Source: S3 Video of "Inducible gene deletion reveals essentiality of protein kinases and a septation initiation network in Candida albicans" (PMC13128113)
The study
The authors use inducible gene deletion in the pathogenic yeast Candida albicans (wild-type reference strain SC5314) to test whether a set of protein kinases is needed for growth and viability, and to get clues to what uncharacterized kinases do.

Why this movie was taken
It follows cells after deletion of orf19.5376, an uncharacterized gene encoding a predicted protein kinase. In the conditional strain, the only remaining gene copy is flanked by recognition sites for the FLP recombinase. Overnight passage in YCB-BSA-YE medium switches on FLP, which cuts that copy out. The culture was then diluted in water, put in a 35 mm dish, covered with YPD agar (rich medium) and kept at 30°C. Single panel, transmitted-light DIC on an inverted microscope; no fluorescent marker. One image every 5 min for 24 h; the printed clock reads hours:minutes, 00:00 to 24:00. No scale bar is shown. Companion movies show wild-type and control cells treated the same way.

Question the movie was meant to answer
How do cells that have lost this gene grow, divide and look over 24 h, and what becomes of them?

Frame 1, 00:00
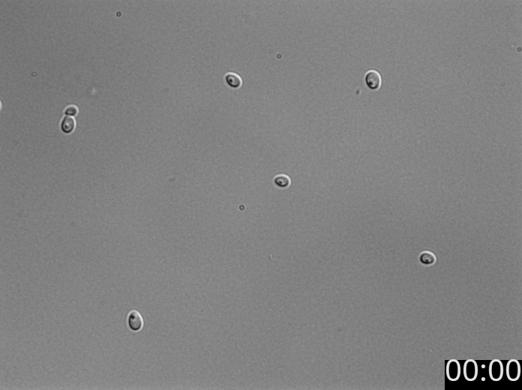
These are Candida albicans yeast cells that have just come out of FLP induction, so most should have lost their last copy of orf19.5376. The movie asks whether they can live without the predicted kinase it encodes. DIC cannot show which cells have excised the gene, and a cell that has may still carry kinase protein made earlier, which would be diluted as it grows and divides.

In rich medium at 30°C, wild-type C. albicans normally grows as budding yeast. A cell commits to division, polarizes actin and secretion to one site, and builds a bud. It then segregates its nucleus, closes the neck with a septum and separates from its daughter, typically in one to two hours. Kinases govern many of these steps, so a stall, misshapen buds, failed separation or lysis would each point to a different role.

At present the cells look intact and mostly unbudded: five are single smooth ovals, and one larger cell carries a smaller one across a narrow neck, either a late bud or an unseparated daughter. Internal structure, probably vacuoles and granules, is visible, with no filaments or ghosts. This fits cells slowed by the overnight passage and only now meeting YPD, so it does not yet reveal a deletion defect.

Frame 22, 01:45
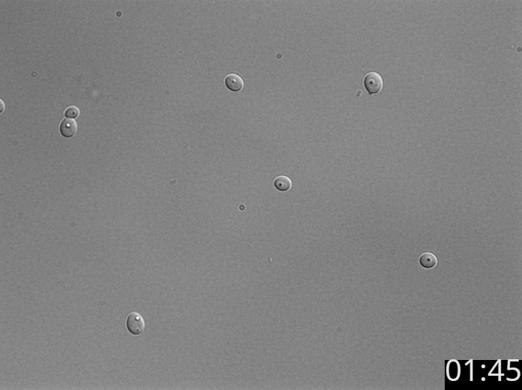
The cells are leaving their starved state and restarting growth: over 1 h 45 min all of them enlarge modestly and round up, and the first shows signs of committing to division. The large cell nearest the top right pushes out a small point at its lower pole at 01:45, absent at 01:30. This is probably a bud emerging, which would mean polarity and the cell-cycle Start decision still work in that cell, though leftover kinase could be supporting them.

The other single cells have no clear bud. A lag like this is expected while yeast rebuild ribosomes and reach the size needed for Start, so slow budding is not yet a defect. The attached pair stays joined, and neither partner has a new bud.

Inside most cells, a compact granule shifts position between frames, probably a particle drifting in a large fluid vacuole; its dark-to-bright switches likely reflect focus. No cell has lysed.

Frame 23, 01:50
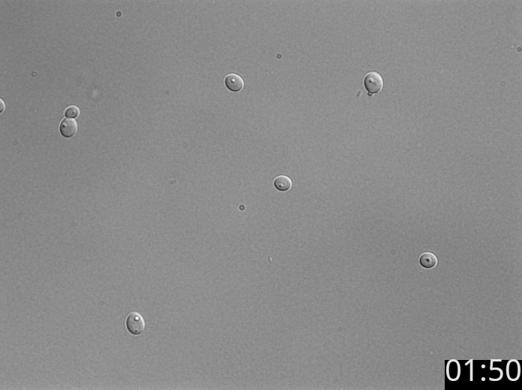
The large cell near the top right is probably building its first bud. The small point at its lower pole has persisted and become a slightly larger, knob-like bump within 5 minutes, which strengthens the earlier reading of bud emergence. In yeast, Cdc42 and its effectors typically aim actin cables and secretory vesicles at one small patch, where the wall is loosened and new membrane and wall are added, so a bud can become visible this quickly. The bump is still tiny, so a particle stuck to the wall is not fully excluded; continued enlargement would settle it.

The other single cells remain unbudded and the pair is still joined, with no measurable growth in this short step. Granules keep changing position or contrast inside several cells, consistent with loose particles in fluid vacuoles. Cells are therefore leaving lag at different times, which says little yet about the missing kinase.

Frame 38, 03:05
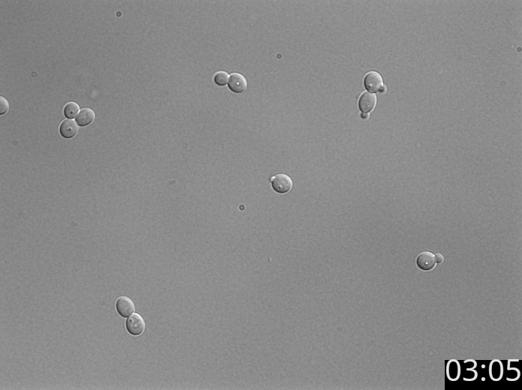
The cells have now left lag and are dividing as yeast, so Start, polarized growth and bud formation all work at this stage. The bump on the top-right cell was indeed a bud: it enlarges quickly until about 02:30, then slows, as yeast typically do when growth gives way to mitosis and septum formation. By 03:05 mother and daughter each carry a new bud, the mother's near the old neck and the daughter's at its far pole. Both rebudding suggests that each received a nucleus, though DIC does not show it. That cycle took about 75 to 80 minutes, a normal pace for this species.

The others follow asynchronously: the bottom-left cell buds by 02:15, the attached pair and upper-middle cell by 02:30, and the right-hand cell by 03:05, when the central cell shows a tiny new bump. Daughters stay attached, which is common under agar. No defect is evident yet, but inherited kinase could still be masking one.

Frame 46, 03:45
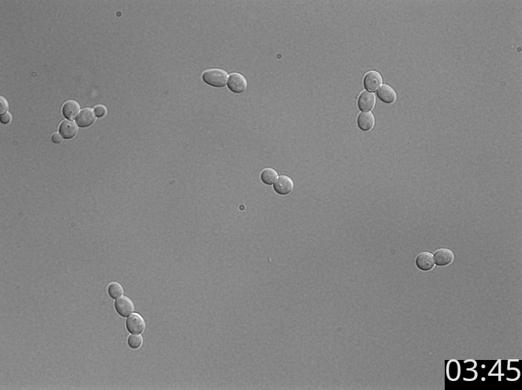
Growth is now going almost entirely into buds while mother cells hold their size, as expected when secretion is aimed at the bud. The central cell's tiny bump was indeed a bud and reaches nearly mother size by 03:45, as do the two buds on the top-right mother and daughter and the one on the right-hand cell.

At bottom left, mother and daughter both bud from their outer poles by 03:20, about 65 minutes after the first bud appeared, so the cycle still turns over at a normal pace. Two cells of the left cluster follow by 03:30, as does the cell at the left edge.

The upper-middle cell's bud differs: some 75 minutes after appearing it is still lengthening, is now longer than its mother, and neither has rebudded. Prolonged tip growth could mean a delay before mitosis, possibly as kinase runs down, but one elongated bud may be ordinary variation. No cell has lysed.

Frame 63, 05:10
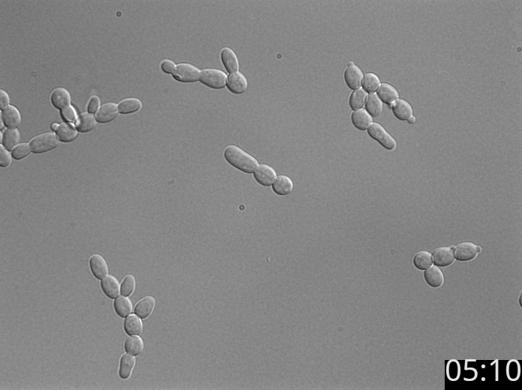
The population keeps proliferating, roughly doubling over this interval, but its new buds are increasingly elongated. The unusually long upper-middle bud was not stuck: it buds from its tip by 04:15, its mother follows by 04:30, and the tip cell rebuds by 05:10. The cell cycle therefore turns over in about an hour. The right-hand pair and bottom-left chain also each double to four and eight cell bodies.

Buds such as the central group's newest one and the lowest at top right outgrow the ovals that bore them. Constricted necks and unseparated, pole-to-pole chains give a pseudohyphal-like look. In the companion wild-type and control movies, cells at this clock time are still short ovals, so rich medium and confinement under agar do not explain the change. Polarized growth probably lasts longer before switching to all-round expansion, perhaps as inherited kinase is diluted.

The central group's original mother has not rebudded although its daughter has, a possible single-cell delay. In the left cluster, a bud growing into the junction pushes the upper cell outward; its bright glare probably reflects overlap, not lysis.

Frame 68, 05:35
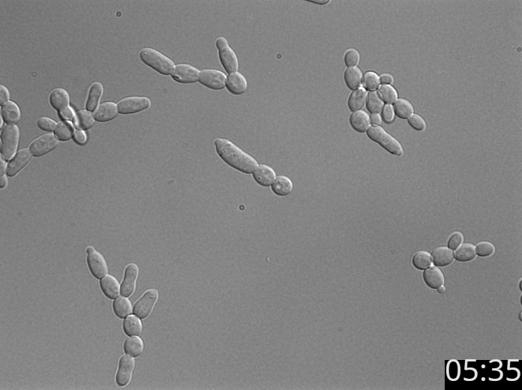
The cells keep entering new division cycles on time, and growth is still directed strongly into bud tips. The upper-middle chain's terminal bud goes from a small knob to longer than the cell that bore it in 25 minutes. Such a burst fits sustained apical secretion, with the switch to all-round growth delayed. By 05:35 another elongated cell in that chain, the uppermost bottom-left cell and probably the long central cell each carry a nub at the far pole, so long cells still reach the next Start.

The response is uneven. The top-right and right-hand groups add several buds, so far short and mostly oval. Different amounts of remaining kinase or mixed excision could explain this, as could position under the agar.

In the left cluster, a rounded bud emerges on the chain's far side from 05:25, supporting overlap rather than lysis. The central original mother remains unbudded, strengthening the case for a delay in that cell. No cell has visibly lysed.

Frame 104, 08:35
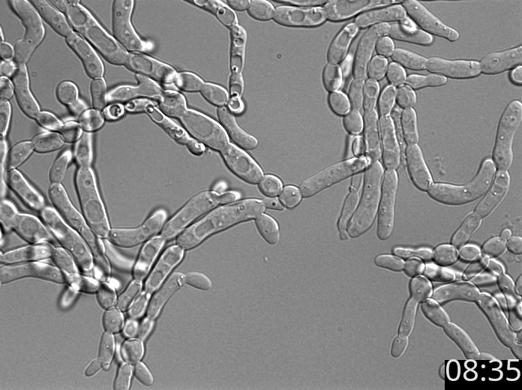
Loss of the kinase now costs cells their viability as well as their shape. Most cells still grow fast, but as long, often swollen cells with large vacuoles, and the top-right and right-hand groups, earlier mostly short, now elongate too. Necks remain constricted, so these are pseudohypha-like chains that still go through bud cycles, with polarized growth probably outlasting its normal window.

The first visible death is a burst. In the top-right group, the lowest chain, an oval cell joined to long ones, is plump at 06:40. By 06:45 every cell in it is a thin, empty outline and granular material fills the gap between the chains, as expected when membrane and wall rupture and linked compartments empty together. A second form appears in the left cluster's arm touching the central chain: between 07:25 and 07:30 adjacent cells shrink around refractile bodies, without obvious release, and then stop growing. An upper-middle branch does the same by 08:05–08:35. Neighbours sharing a fate also fits kinase diluted within a lineage, though wall weakness or failed mitosis could each underlie it.

The central original mother finally buds by 07:25, so it was delayed, not permanently arrested.

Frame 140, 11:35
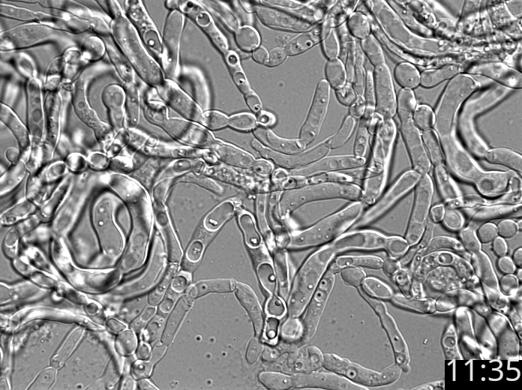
Cells lacking the kinase keep extending, but growth now increasingly ends in death at the youngest tips. In the central chain, the short bud on the arched cell becomes a long daughter, which from 09:45 forms its own bud. That bud swells, becomes misshapen by 10:05, and between 10:10 and 10:15 the arched cell, daughter and bud all shrink within one 5-minute step as particles appear just beyond the bud. Failure of the new wall at the bud probably released the pressure of all three, so they may share incomplete seals, although failed mitosis upstream remains possible.

Two neighbouring filaments follow at their tips. One pushes out a thin knob at 10:50 that balloons into a lobed mass; the other swells from 10:55 and loses its bright outline by 11:10. By 11:25 granules and rounded remnants fill the space between them, probably escaped cytoplasm. Inside the arc of the right-hand group, granular material also spreads by 11:05–11:35.

The previously shrunken upper-middle branch has not lengthened, supporting death or permanent arrest. Survivors still polarize: a left-cluster chain curls into a ring by 10:35, likely steered by crowding under agar. Small oval cells at the right edge by 11:35 retain near-normal yeast shape; they may be unexcised escapers, although DIC cannot establish genotype.

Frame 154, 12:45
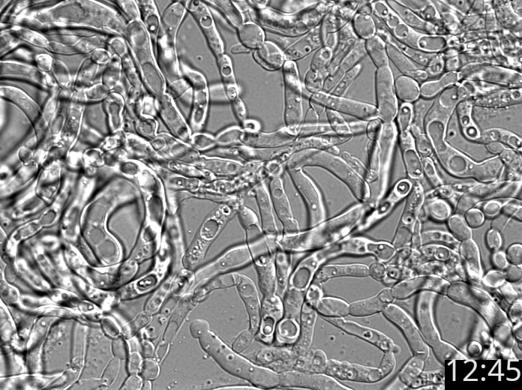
Surviving cells still polarize and elongate vigorously, while others fail abruptly beside them, so the defect is one of sustaining viability rather than of growth itself. From 12:00, a tip from the central group advances across its neighbours by several cell widths. Two slim branches emerge near a top-right neck and lengthen together, and the bottom chain's lead cell also keeps extending. This requires working secretion and turgor.

Meanwhile the central oblique cell, smooth at 11:45, is narrower by 12:00, with beaded contents and a refractile body at its tip, and hardly changes afterwards. The swollen arched pair on the right loses its plump outline by about 12:10, and the left ring's contents break into clumps. Such quick loss of volume probably reflects failure of membrane or wall integrity. By contrast, the lower central vacuolated cell turns granular more gradually, so deaths may take different routes.

The right-edge cells remain oval and intact, still consistent with escapers.

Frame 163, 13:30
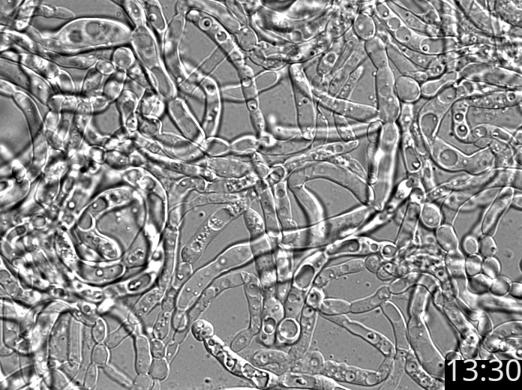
Loss of the kinase continues to kill cells that were growing well, and one 5-minute step takes two at once. The bottom chain's lead cell, extending until recently, is plump and smooth at 12:45. By 12:50 its contents have shrunk into beaded, refractile clumps, and it shows no clear growth afterwards. In the same step the curved cell inside the left ring, still broad and filled by several large vacuoles at 12:45, shrinks to a narrow, waisted body, and neighbours in the ring become clumped. Collapse this fast suggests sudden loss of membrane or wall integrity rather than slow starvation, although a mitotic failure upstream is not excluded.

Breakdown after collapse is slower. The curved cell's lower part fills with granules by 13:20–13:30, and the already shrunken long oblique cell loses the rounded, refractile-centred compartment at its tip by 13:05. These later changes are probably decay of dead cells, not a separate route to death.

Survivors still polarize: an upper-middle branch crosses open space by two or three cell widths, and the long central tip advances and appears to carry a small bud by 13:30. Right-edge ovals shift position yet remain yeast-shaped and intact, still fitting escapers.

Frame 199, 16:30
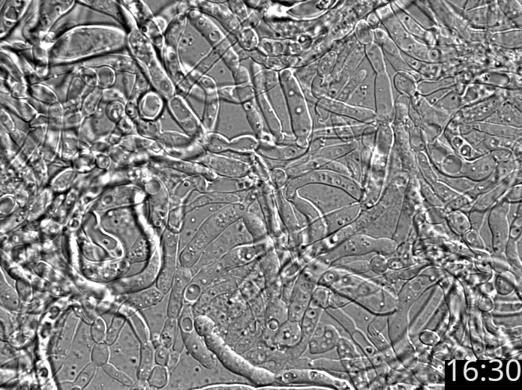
Death now outpaces growth in the visible population, and the largest loss takes a whole linked group at once. The long central cell is full and still near its greatest length at 14:35. By 14:40 it, the branch crossing above it, another oblique branch and a filament growing down toward the bottom lead cell have all faded to thin outlines, with granules newly filling the space around their tips. Several of these branches meet at the same top-right junction, while the left cluster beside them is unchanged, so this is not a focus shift. A breach emptying connected compartments would explain it; several related cells reaching one weakness together is less likely but possible.

Smaller losses follow the same abrupt pattern. In the left cluster, a plump horizontal cell loses its relief between 15:05 and 15:10. A thick oblique cell that enters from the right reaches full length by 15:30, stops, and turns granular between about 16:15 and 16:25. The swollen upper-left cell instead keeps its outline as its vacuoles give way to granules by 16:30, so its state is unclear. The bottom lead cell has not lengthened since collapsing; its clumps are now fine granules, probably contents breaking down.

Two upper-middle branches still look intact but barely grow after 15:00. The right-edge ovals have not produced an obvious expanding yeast colony, weakening the escaper idea, though crowding obscures them.

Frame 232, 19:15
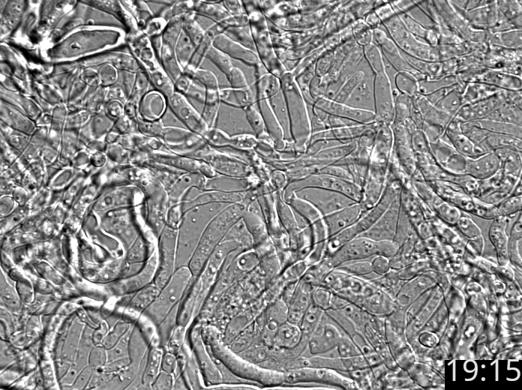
Some cells still have enough turgor and secretion to elongate quickly even as death spreads, so growth has not yet stopped. The clearest case is beside the dead bottom lead cell: a chain that has entered from the lower edge by 17:15 sends one branch up from its tip by about 18:25 and a second by 18:45. By 19:15 both extend across several old cell bodies. New filaments also cross the right side. These survivors may come from lineages that lost the kinase later, or be unexcised cells, but their elongated form argues against simple recovery.

Elsewhere the losses continue. The short cells beneath the lower-left arch shrink or lose their outlines between about 18:00 and 18:35, leaving debris. A round cell atop the ring fades by 18:50 and gives way to granules, probably by lysis. The swollen upper-left cell, granular while still full at 16:30, is clear inside by 17:15, and its contents draw back from one end by 17:35. A particle then drifts through the smooth interior, probably one large vacuole, inside a bright rim, so this cell is losing volume but has not clearly burst.

The separate round upper-left cell enlarges slightly without a visible bud, perhaps because its polarity is lost or its cycle is arrested.

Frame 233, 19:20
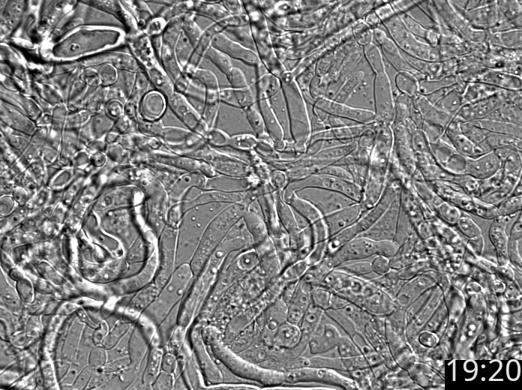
The survivors and the dead cells look essentially the same after these 5 minutes, so most of the population is now static on this timescale. The slender branches beside the dead bottom lead cell show no clear advance. Either their growth has slowed since the last interval or the step is too short to measure it, and later frames will decide.

The clearest activity is inside cells. In the separate round upper-left cell, the large internal compartment, probably a vacuole, goes from off-centre to nearly concentric while the wall keeps its smooth, round outline. The cell therefore probably retains turgor and fluid contents, but a drifting vacuole does not prove it is alive, and it still has no bud. Granules also rearrange in the neighbouring oblique chain, by active transport or simple diffusion.

The collapsed remnants keep their shape and no new lysis is evident. Small contrast changes in the crowded left cluster are too ambiguous to call growth.

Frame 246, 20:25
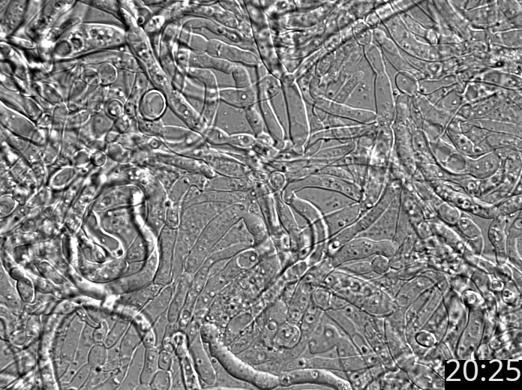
The new filaments beside the dead bottom lead cell fail within an hour of their rapid growth, so vigorous elongation there was not recovery. Their supporting chain and the longer branch keep bright, full outlines until 19:30, then both narrow sharply by 19:35, as expected when joined compartments lose turgor through a failed membrane or wall. The shorter branch survives that step and, from about 19:40, forms a rounded bud at its tip. The bud swells behind a distinct neck until 20:00; by 20:05 bud and branch have lost their full outlines and granules lie in the previously clear space, so it probably burst. Failure just after a bud expands supports weak wall at the growth site, although lysis could still follow an earlier cell-cycle failure.

The swollen upper-left cell fails as abruptly. Its smooth interior and bright rim persist at 19:25, and by 19:30 they are replaced by granules and round bodies, probably because its large vacuole and membrane gave way. The separate round cell remains smooth and unbudded while its internal compartment shifts, fitting intact but arrested. At the right, crowded cells become more granular, and no clear recovering yeast colony appears.

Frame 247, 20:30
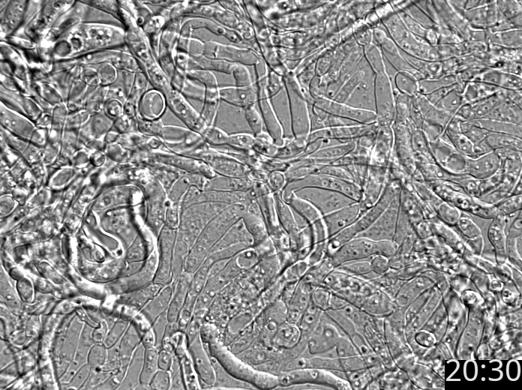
Cells in the upper-middle part of the colony probably lose turgor together, in another sudden failure within five minutes. At 20:25 the chain running down to the forked junction is broad, with strong edges, as is the oblique arm leaving the junction. By 20:30 the descending chain is reduced to thin lines and granules, the oblique arm is visibly narrower, and a slim, granular segment lies just below the fork. Nearby cells stay sharp, so a focus change is an unlikely explanation. Joined segments shrinking in the same interval fits a breach whose effects spread through incompletely sealed septa, or linked cells reaching the same weakness together; DIC cannot separate these.

The upright cells below the junction shift slightly, probably because the collapsing chain no longer presses on them. That is relaxation rather than growth.

The round upper-left cell remains smooth and unbudded while its contents rearrange, and the filament remnants near the lower edge do not recover.

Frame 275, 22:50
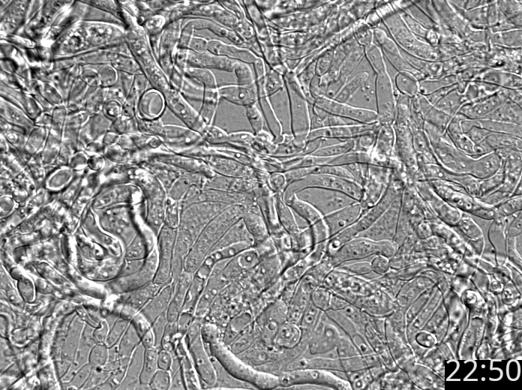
Most of the colony is now static or dead, and one of its last growing cells again ends in a burst. The plump cell at the left edge still has turgor and polarity: a bud at its rounded end pushes out a further swelling between about 20:50 and 21:00, and this balloons until 21:10. By 21:15 the swelling is lost and the plump cell behind it is narrower and flat. Failure soon after new wall expands repeats what the short branch did earlier and again points to weak wall at growth sites, although DIC cannot show the breach.

Near the forked filaments that failed earlier, a row of round bodies appears, but this is not a new filament. The walls of the collapsed longer branch can already be traced along the same curve at 22:35, and the bodies fill most of its length by 22:40. Tip growth could not cover several cell widths in 5 minutes, so material has probably moved into a dead tube. The supporting chain's internal compartments change in the same step, so its contents may have been squeezed through a poorly sealed neck. Whether the bodies are vacuoles or fluid droplets is unknown.

The round upper-left cell stays intact and unbudded while its contents shift, still fitting arrest.

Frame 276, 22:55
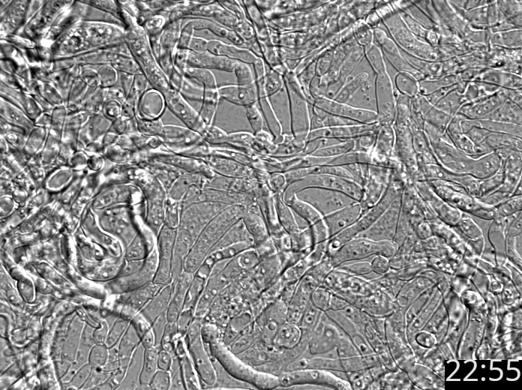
The colony is essentially static over these 5 minutes: no cell clearly lengthens, buds or lyses, and the collapsed remnants keep their shapes. The row of round bodies stays inside the shell of the dead longer branch, and neither it nor the tube advances toward the central group. That fits material that has settled in an empty wall rather than a living tip.

The clearest change is again inside the round upper-left cell. The curved boundary of its internal compartment, probably a vacuole, lies across the cell at 22:50 but follows the wall more closely at 22:55, while the wall stays smooth and unbudded. Its contents are therefore still fluid and its envelope intact, which fits a cell that stopped dividing without bursting. Passive drift would look the same, so this movement does not show that it is alive. The nearby oval cell also stays intact and unbudded.

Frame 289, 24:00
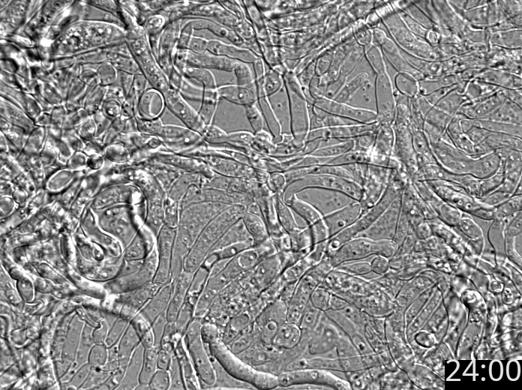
The colony ends the movie almost arrested, with little sign of recovery. The row of round bodies in the dead branch persists to about 23:40, then gives way to fewer, longer stretches by 24:00. The bodies probably merge, which needs no living cell. The thick bottom lead cell, dead since it collapsed, keeps its walls and does not lengthen, and other collapsed remnants do not refill.

The round upper-left cell remains smooth and unbudded, and no larger, while its internal boundary swings back and forth, still fitting arrest without lysis. In the crowded left cluster, rounded outlines gradually shift and sharpen, perhaps from slow growth or settling of overlapping cells.

Over 24 h, these cells first budded at near-normal pace, then formed long, swollen chains, and mostly died or stopped, whereas the companion wild-type and control cells became crowded layers of oval yeast within 10–12 h. That supports a need for the kinase in sustained viability, probably unmasked as inherited protein was diluted. Repeated bursting of fresh buds and tips points to wall or membrane failure as a direct cause of many deaths, but whether a cell-cycle failure comes first cannot be told here.

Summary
Budding yeast must coordinate polarized secretion, wall building, nuclear division and septation. Here the cells keep growing after induced loss of orf19.5376, but progressively lose normal shape and then viability. They leave lag and bud from about 01:45, completing early cycles in roughly 65–80 minutes, probably supported by inherited kinase. By 05:10, many buds are elongated and stay attached in constricted chains, suggesting that polarized growth outlasts its usual window. The first visible lysis empties a whole chain between 06:40 and 06:45, and by 08:35 long, often swollen, vacuolated cells dominate. Actively growing cells then fail repeatedly, usually within one 5-minute step: a bud and the two cells behind it by 10:15, two ballooning tips by about 11:25, the bottom lead cell by 12:50, and several linked central branches together between 14:35 and 14:40. Late filaments still grow quickly, but collapse between 19:30 and 20:05, and a budding cell at the left edge collapses by 21:15. By 24:00 the colony is nearly static, mixing collapsed remnants, lysed material and a few intact but non-dividing cells.

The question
The movie answers largely. Cells bud almost normally for several hours (01:45–03:45), become elongated, pseudohypha-like chains (05:10–08:35), then largely die or stop (06:45–24:00). No clear recovering yeast colony emerges. In the companion movies, wild-type and control cells stay oval yeast and become crowded layers in 10–12 h, so agar, medium and crowding alone do not cause this. Mutants with a K65R change in the protein elongate and die in a similar way even when sparse, which argues against nutrient depletion and suggests that kinase activity itself is needed. In the auxin-inducible movie, elongated buds are present by 01:45, as expected if inherited protein delays the effect after gene deletion. The movie does not show the kinase's function: no marker reports nuclei, wall, septa or membrane integrity, and DIC cannot confirm which cells excised the gene or are dead.

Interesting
First, joined compartments often fail together, at 06:45, 10:15, 14:40, 19:35 and 20:30, and at 22:40 material apparently enters a dead branch in one step. Septa may seal incompletely, or related cells may reach the same weakness together. Confidence is high for the pattern, low for the cause. Calcofluor white for septa, propidium iodide for membrane breach, and cytoplasmic GFP photobleaching could separate these.

Second, several deaths begin where wall is newest: buds or tips swell, become misshapen and are lost within minutes (10:05–10:15, 10:50–11:25, 19:40–20:05, 20:50–21:15). The kinase might support wall integrity during growth, or a blocked cycle might force growth until the wall fails. Confidence is moderate. Rescue by sorbitol would support wall weakness.

Third, early buds elongate while cycles still turn over (04:15–05:35), so a complete mitotic block cannot explain the first shape change. In other C. albicans work, loss of the mitotic-exit kinase Cdc15 first arrests large-budded cells, which then form filaments typically lacking constrictions and lose viability (PMC5995815). The constricted, rebudding chains here differ at first, although a later arrest could add to the elongation. Confidence is moderate. Nuclear, spindle and actin markers, with rapid kinase depletion, would show which defect comes first.

Fourth, the separate round upper-left cell stays smooth, unbudded and the same size from about 19:15 to 24:00 as its contents shift. It may have arrested or lost polarity without lysis, or be dead but intact. Confidence is low, from one cell. Viability dye and regrowth after micromanipulation would test this.

